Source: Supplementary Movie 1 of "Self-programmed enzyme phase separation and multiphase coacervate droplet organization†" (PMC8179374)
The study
The authors work with a cell-free mixture of an enzyme, glucose oxidase (GOx, from Aspergillus niger), and an oppositely charged polysaccharide, DEAE-dextran. GOx converts glucose to gluconolactone, which hydrolyses to gluconic acid and so acidifies unbuffered water. Both polymers change their net charge with pH. The authors test how the enzyme's own activity affects liquid-liquid phase separation of the mixture.

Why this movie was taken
It is the low-glucose condition of a comparison between glucose doses. GOx (0.40 mg/mL) and DEAE-dextran (0.064 mg/mL) were adjusted to pH 10.2 with NaOH, given 0.5 mM glucose, and sealed in a glass capillary chamber passivated to limit wetting. Loading took about 2 min after glucose addition. Single panel, transmitted-light optical microscopy, 63x oil lens, no fluorescent label; grey levels show optical contrast only. One frame every 10 s for about 45 min; the printed clock reads min:s. Scale bar 10 µm.

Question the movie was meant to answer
Does the appearance of the mixture change over time after a small amount of glucose is added, and if so, how and when?

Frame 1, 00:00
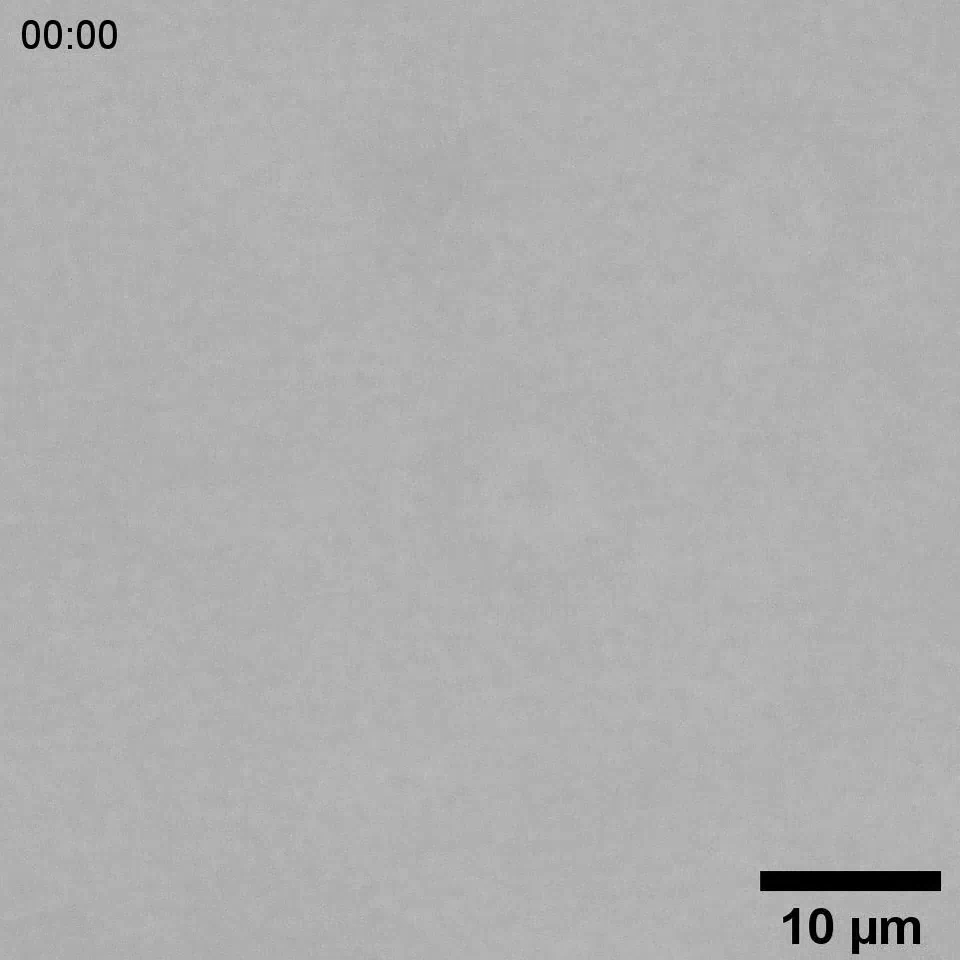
GOx and DEAE-dextran have probably begun to condense already, out of focus: no sharp, refractile droplet is in view, but at least two broad, very faint discs with dark surrounds, several micrometres across, stand just above the background, as droplets lying well away from the focal plane would look. A blemish in the light path could mimic them in a single frame. Because contrast here comes from refractive-index differences, complexes too small to resolve could also be present.

GOx is an acidic glycoprotein (pI near 4), so at pH 10.2 it should be strongly negative. DEAE-dextran carries amines that gain positive charge when protonated, and at this pH many of them are probably neutral, which leaves too little attraction for coacervation, the condensation of opposite polyelectrolytes into a dense liquid.

The enzyme can change that itself. GOx passes electrons from glucose through its FAD cofactor to oxygen, making hydrogen peroxide and gluconolactone, which hydrolyses to gluconic acid. As pH falls, DEAE-dextran should charge up while GOx stays negative until pH nears its pI, so there should be a pH window in which the two condense. The experiment asks whether 0.5 mM glucose brings the mixture into that window, and whether it stays there; dissolved oxygen in the sealed chamber may also limit the acid made.

Clock zero is not reaction zero. Catalysis has probably run for about 2 min already, long enough for phase separation to have started during loading.

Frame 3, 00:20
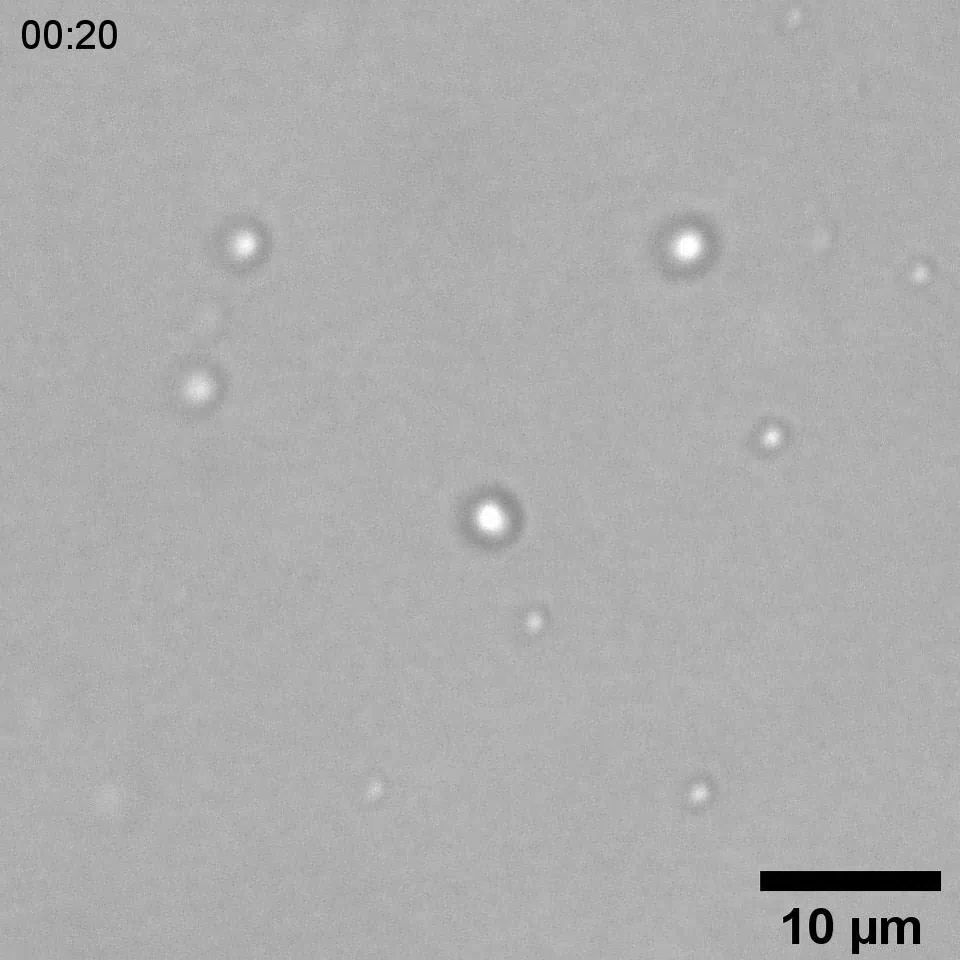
GOx and DEAE-dextran have condensed into micrometre-scale droplets, so the mixture is inside its phase-separation window within the first minutes after glucose addition. About a dozen round, refractile droplets of different sizes now lie apart in an otherwise clear solution, as expected for a polymer-rich coacervate liquid denser than its surroundings.

Their arrival probably reflects entry into focus more than formation in 20 s: at 00:10 the largest are broad, faint discs that then tighten into sharp droplets, whereas growth would widen them. Two of those discs lie within a few micrometres of the faint ones at 00:00, so condensation likely began during loading. The droplets are probably settling toward the chamber floor, though a focus shift would look the same.

The likely driver is gluconic acid lowering the pH and re-protonating DEAE-dextran's amines, so it binds the negative GOx. The movie does not measure pH, and newly nucleated small droplets cannot be excluded.

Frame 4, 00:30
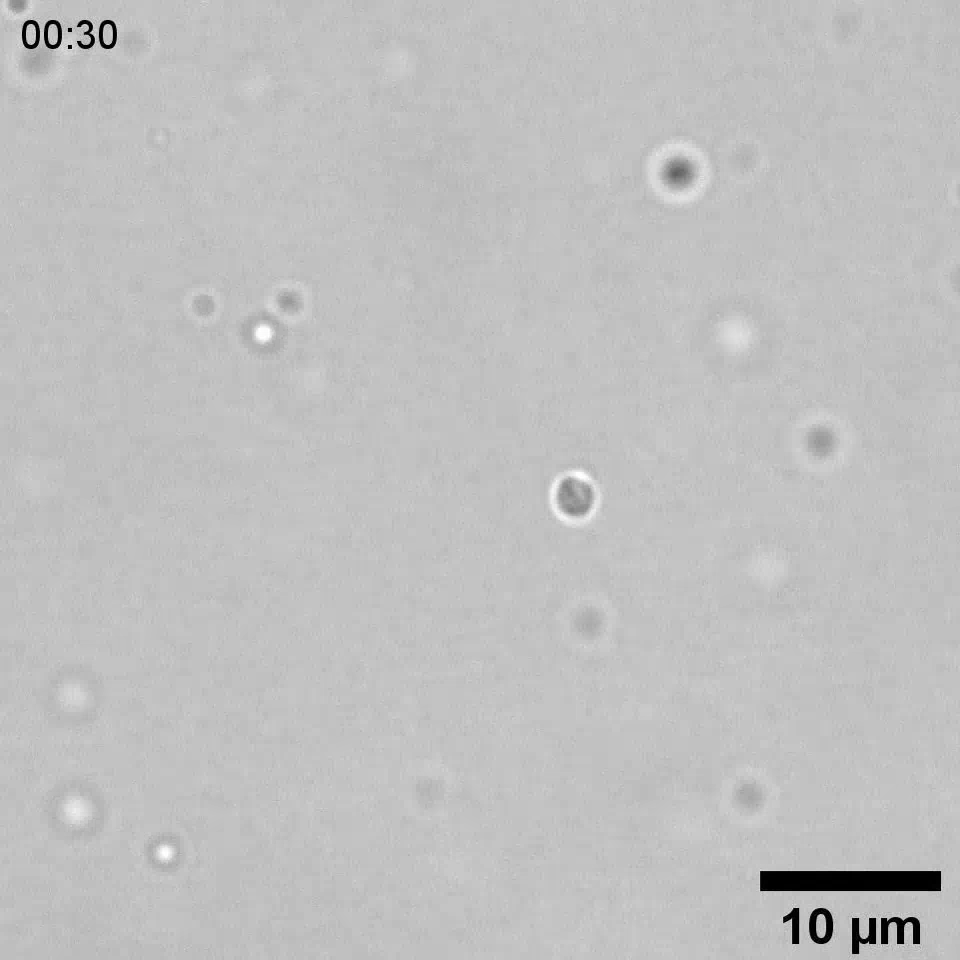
GOx and DEAE-dextran remain condensed into separate droplets, now seen at several depths, so coacervation persists. Some droplets have dark centres with bright rims while others keep bright centres, a contrast reversal that reports which side of focus they lie on, not a change in composition. More are in view, but this does not establish new nucleation.

Four small droplets shift together by about 3 µm and reverse contrast together. Brownian motion should scatter freely suspended micrometre-sized droplets over 10 s, so these probably rest near a chamber surface, with the stage and focus having moved. That weakens my settling explanation for this interval, although larger droplets move differently and may still be suspended.

One sharply focused droplet, about 2.5 µm across, has an uneven interior with a paler streak. It could be a dilute pocket inside the dense liquid, a partly fused pair or a gel-like particle; this single view cannot decide.

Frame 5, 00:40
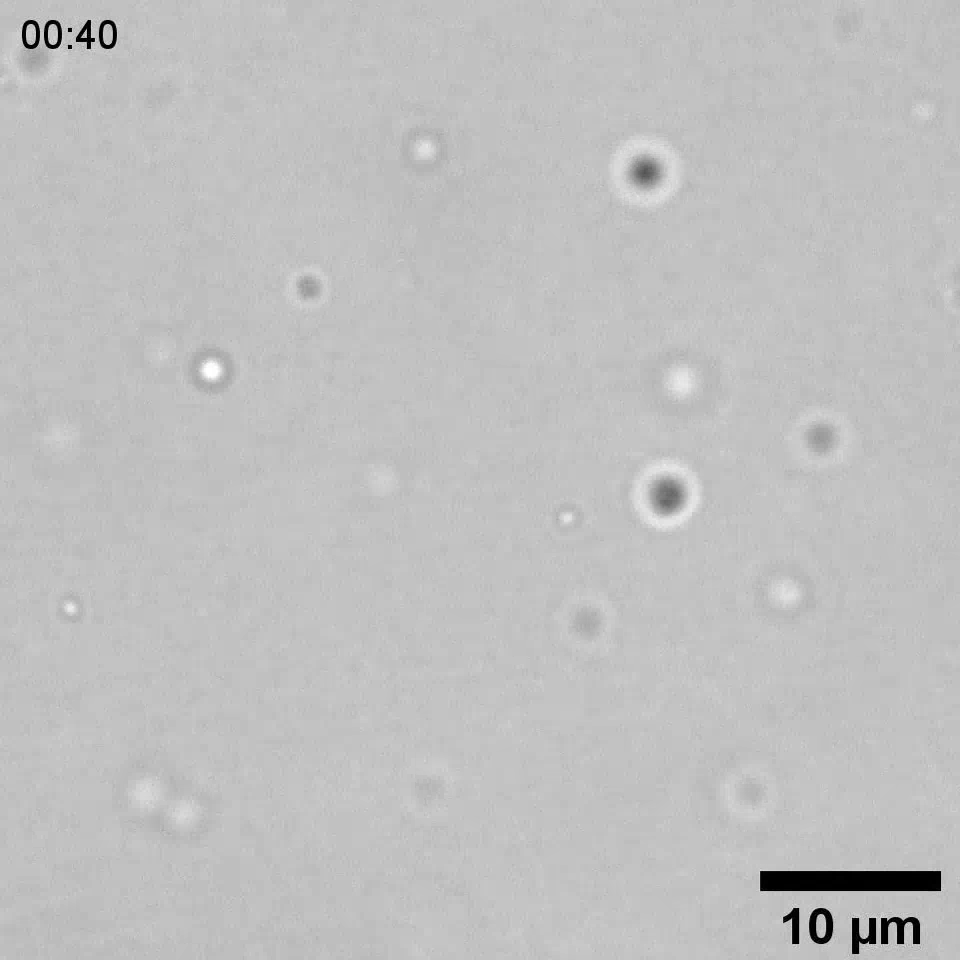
GOx and DEAE-dextran stay condensed, and the droplets now behave as two populations: some diffuse freely while others are held in place. At least four faint, dark-centred bodies keep both position and focus, so the stage and focus were nearly steady, and these are probably attached to a chamber surface (debris there could look similar). Around them, other droplets appear to move about 1-5 µm in different directions, roughly what Brownian motion allows in water over 10 s.

Several free droplets also change focus in the same sense, with blurred bright-centred ones sharpening and dark-centred ones defocusing further. Against a steady reference, this revives settling of the dense phase as an explanation.

The uneven droplet is probably the one now about 5 µm away with a smooth dark centre, but defocus would hide its streak, so its interior remains unresolved. Neither fusion nor clear growth is visible; the two blurred droplets lying close together may sit at different depths.

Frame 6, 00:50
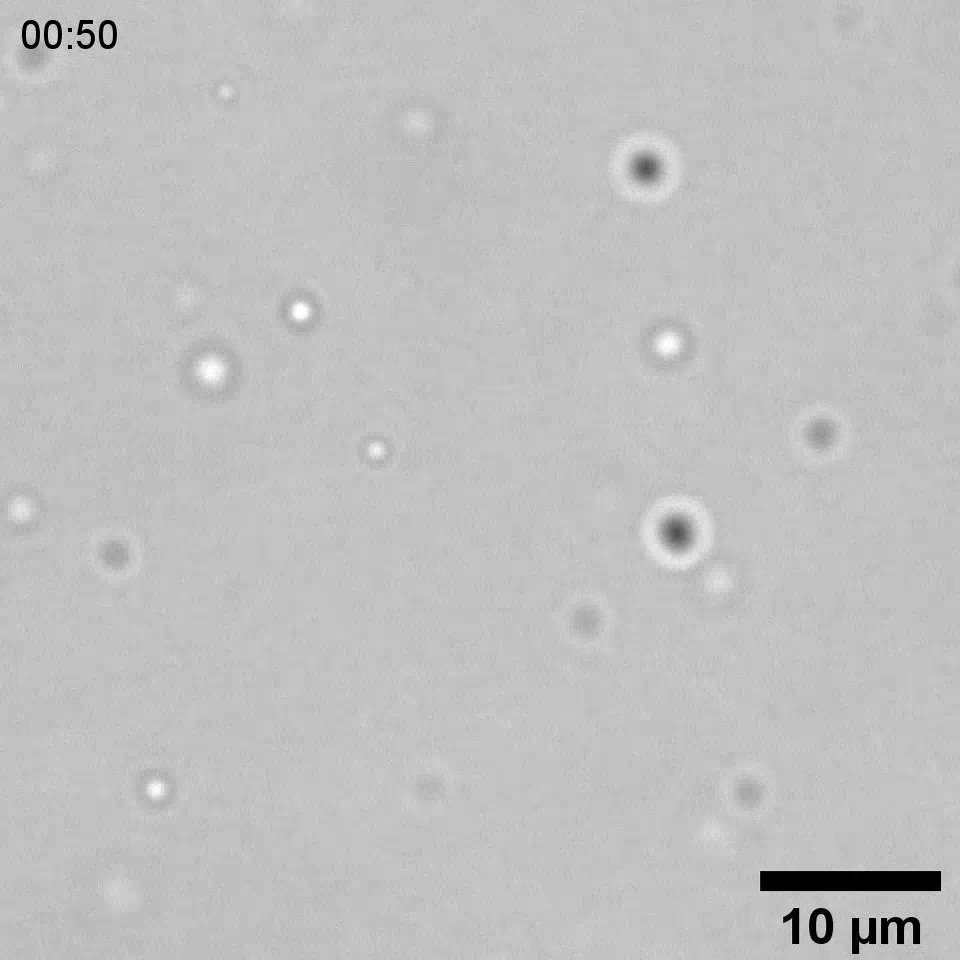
GOx and DEAE-dextran remain in the two-phase state with no clear change in the amount of condensate: about as many droplets are in view as before, and none has obviously grown. The faint dark-centred bodies again keep position and focus, so the movements around them belong to the droplets.

One of the two largest droplets moves about 2 µm while the other barely shifts, and both lose focus slightly in the same sense, as expected if the dense liquid is sinking. Smaller droplets are mixed: two bright-centred ones seem to sharpen, another fades. Brownian motion probably dominates at their size, so my settling explanation should be limited mainly to the large droplets. Many small ones cannot be followed with certainty across 10 s.

Where two blurred droplets lay close together, one sharp droplet remains, with a faint one about 6 µm away. They could have fused, but separation or movement out of focus fits equally well, especially as the remaining droplet looks no larger.

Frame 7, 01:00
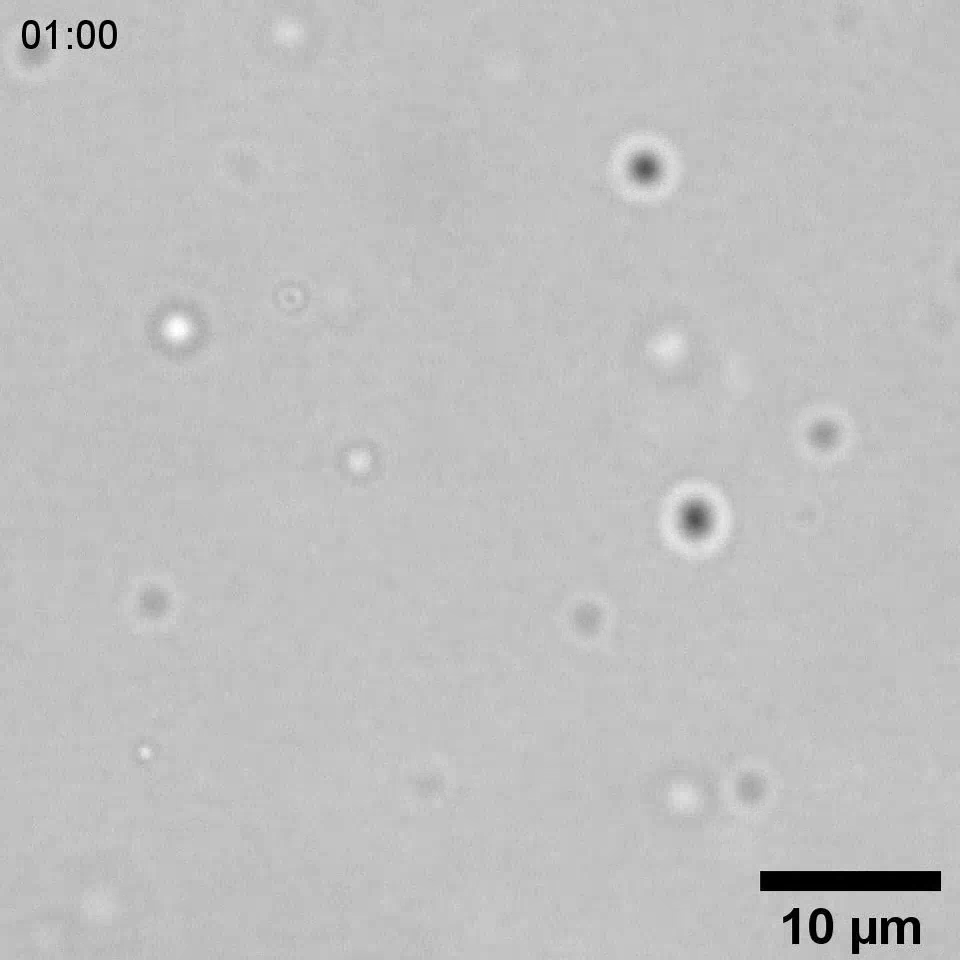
GOx and DEAE-dextran stay condensed with no sign of growth or dissolution, and Brownian motion still accounts for most of what happens. The faint held bodies again keep position and focus, but smaller droplets move about 1-3 µm and their focus changes run in both directions: one near the field's upper left now passes almost exactly through focus and a few others sharpen, while another stays in place but blurs.

The two largest droplets hardly change focus. One stays put and the other shifts about 1.3 µm, so the sinking I inferred at 00:50 does not visibly continue. A droplet this size, if appreciably denser than water, should fall microns in 10 s, so they may already be near the chamber floor, where drag slows diffusion; a small density difference is the alternative.

A faint droplet beside the lower large one is no longer visible. Fusion is possible, but the large droplet is not clearly bigger, so loss from focus is likelier.

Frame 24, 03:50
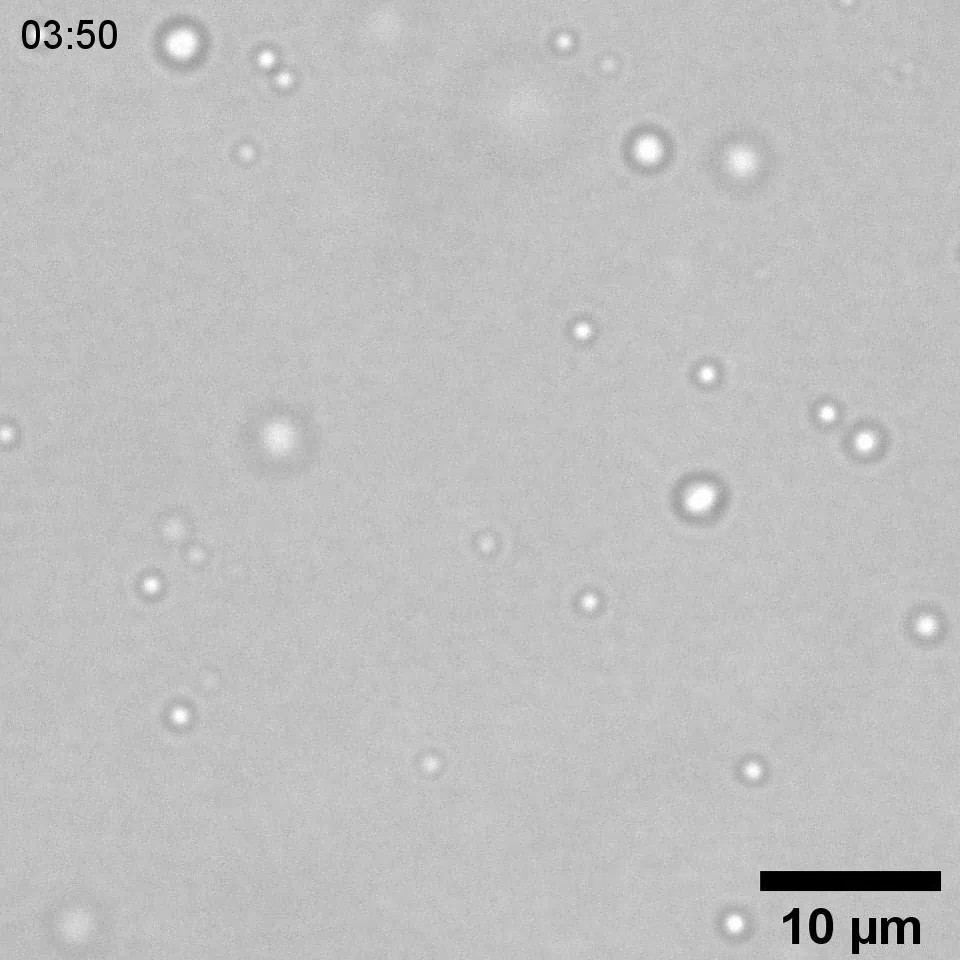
GOx-DEAE-dextran droplets are accumulating on a chamber surface, and the dense phase already coalesces like a liquid. Two free droplets about 2 µm apart at 01:40 are replaced at 01:50 by one larger, round droplet, which lands and by 02:40 is held at upper left. There a second droplet touches it at 03:10 and is gone at 03:20, when the held one is over a tenth wider and still round. Neither joining moment is caught, but disappearance with lasting growth is what fusion predicts.

Many other droplets, including both of the largest from 01:00, share one small drift of about 1 µm and then hardly move for nearly 2 min, whereas free Brownian droplets would wander microns, so weak adhesion despite passivation is likely. Their joint switch from dark to bright centres by 02:00 is a refocus.

Delivery from above also continues: near the right edge a blurred droplet sharpens as it moves and, by 03:20, stops about 2.6 µm from a held neighbour. More droplets in focus therefore need not mean more condensate.

The lower large droplet stays oval for over 2 min while the other remains round. A low-viscosity liquid this small should round up quickly, so it is probably partly gel-like, an unfused pair or pinned at its base.

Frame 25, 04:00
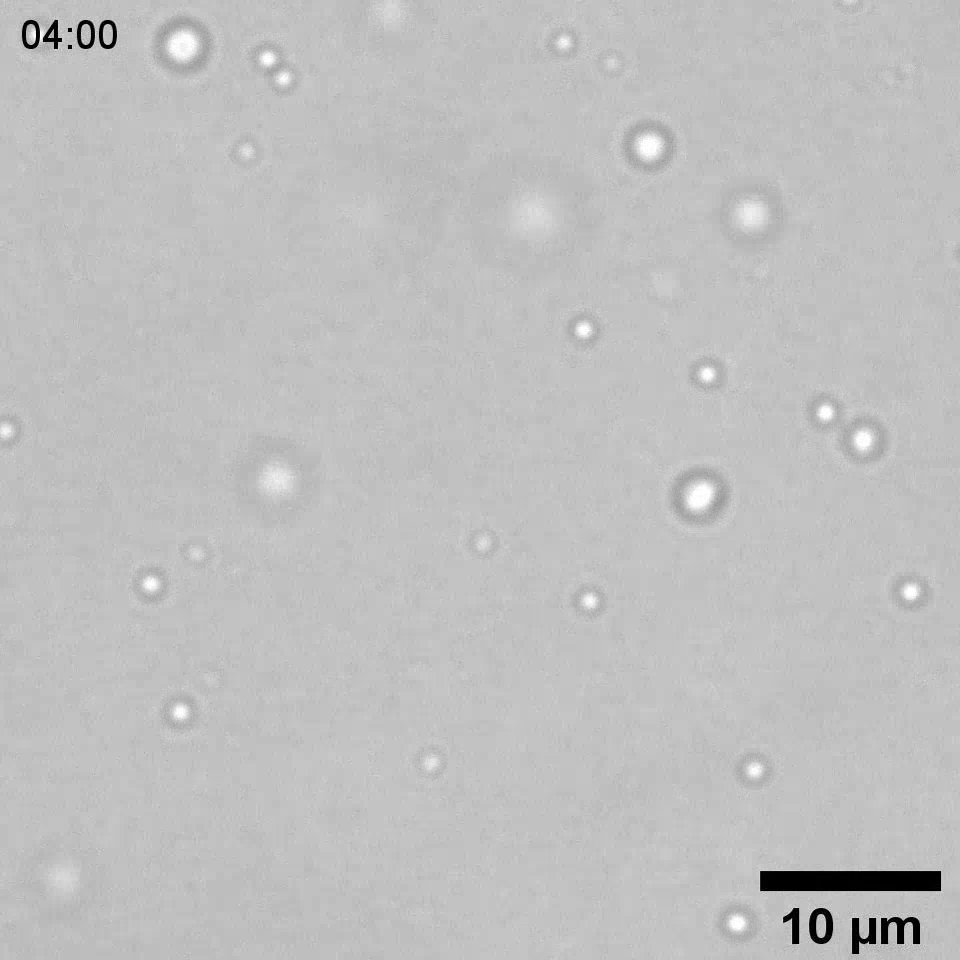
The surface-held droplets of GOx and DEAE-dextran stay put, while the free ones above them keep diffusing. About fifteen droplets, including both of the largest, keep position and focus to within a fraction of a micrometre, supporting adhesion. Several others move about 2-3 µm in 10 s in opposing directions, so Brownian motion, rather than flow in the sealed capillary, explains them.

Delivery from above probably continues: a broad, faint droplet between the two upper large ones is now brighter and more compact, apparently the one seen about 6 µm away at 03:50. Another, near the right edge, sharpens to match the held droplets, although it also shifted 2 µm, so it has not demonstrably stuck.

No fusion is visible. The close pair beside the upper-left large droplet stays about 1.4 µm apart, consistent with pinning, and the oval droplet has not rounded. With no clear growth or shrinkage, the mixture probably remains inside its phase-separation window.

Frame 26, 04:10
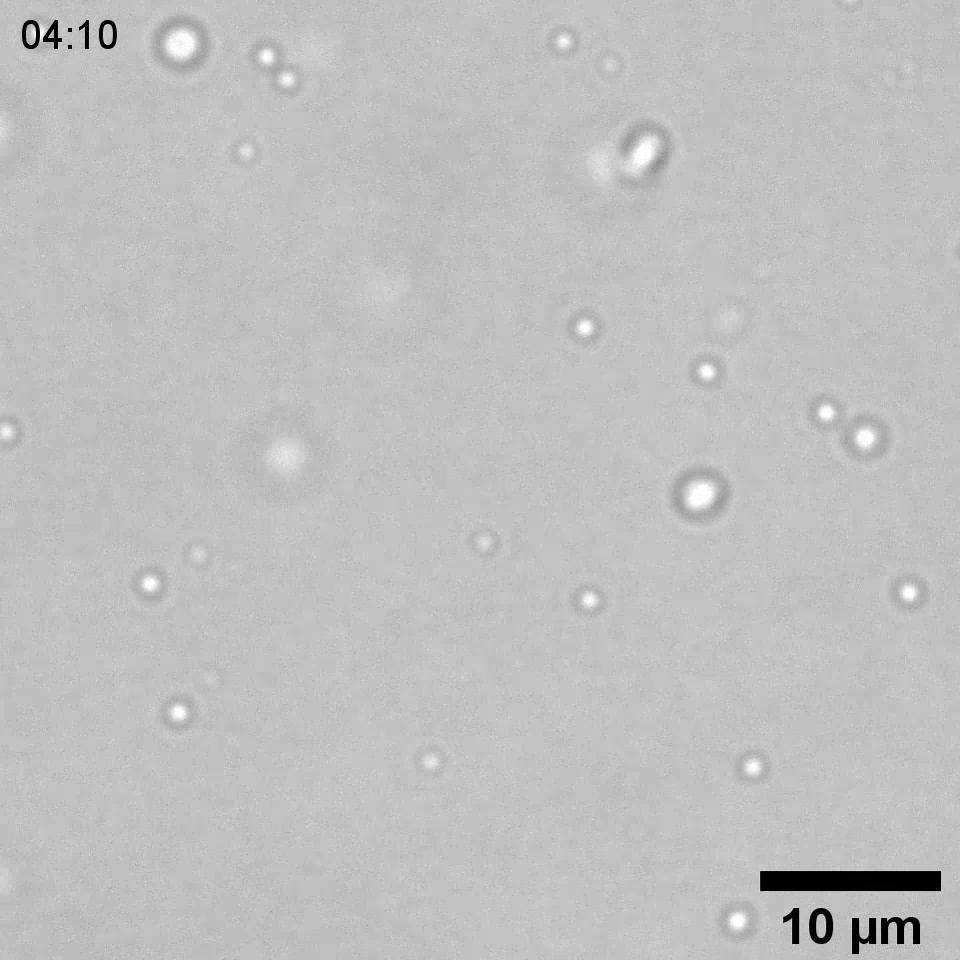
A surface-held droplet of GOx and DEAE-dextran has probably been met by a free droplet, giving another candidate for coalescence. The large upper-right droplet, round at 04:00, is now elongated, with a bright core about twice as long as wide and its centre displaced by a few tenths of a micrometre. A blurred droplet also lies close to its left, apparently at another depth.

Two free droplets that flanked it at 04:00 are no longer where they were, about 5 and 7 µm away. Brownian motion could plausibly bring in both, one as the blurred neighbour and the other as added material, but 10 s sampling hides their paths. Partial fusion, sticking without fusion, or overlap at different depths all fit; prompt rounding with a lasting gain in size would favour liquid fusion.

The lower oval droplet could have formed the same way, which supports the unfused-pair idea. Elsewhere, held droplets stay put without clear growth, so this change looks like redistribution of existing condensate rather than new condensation.

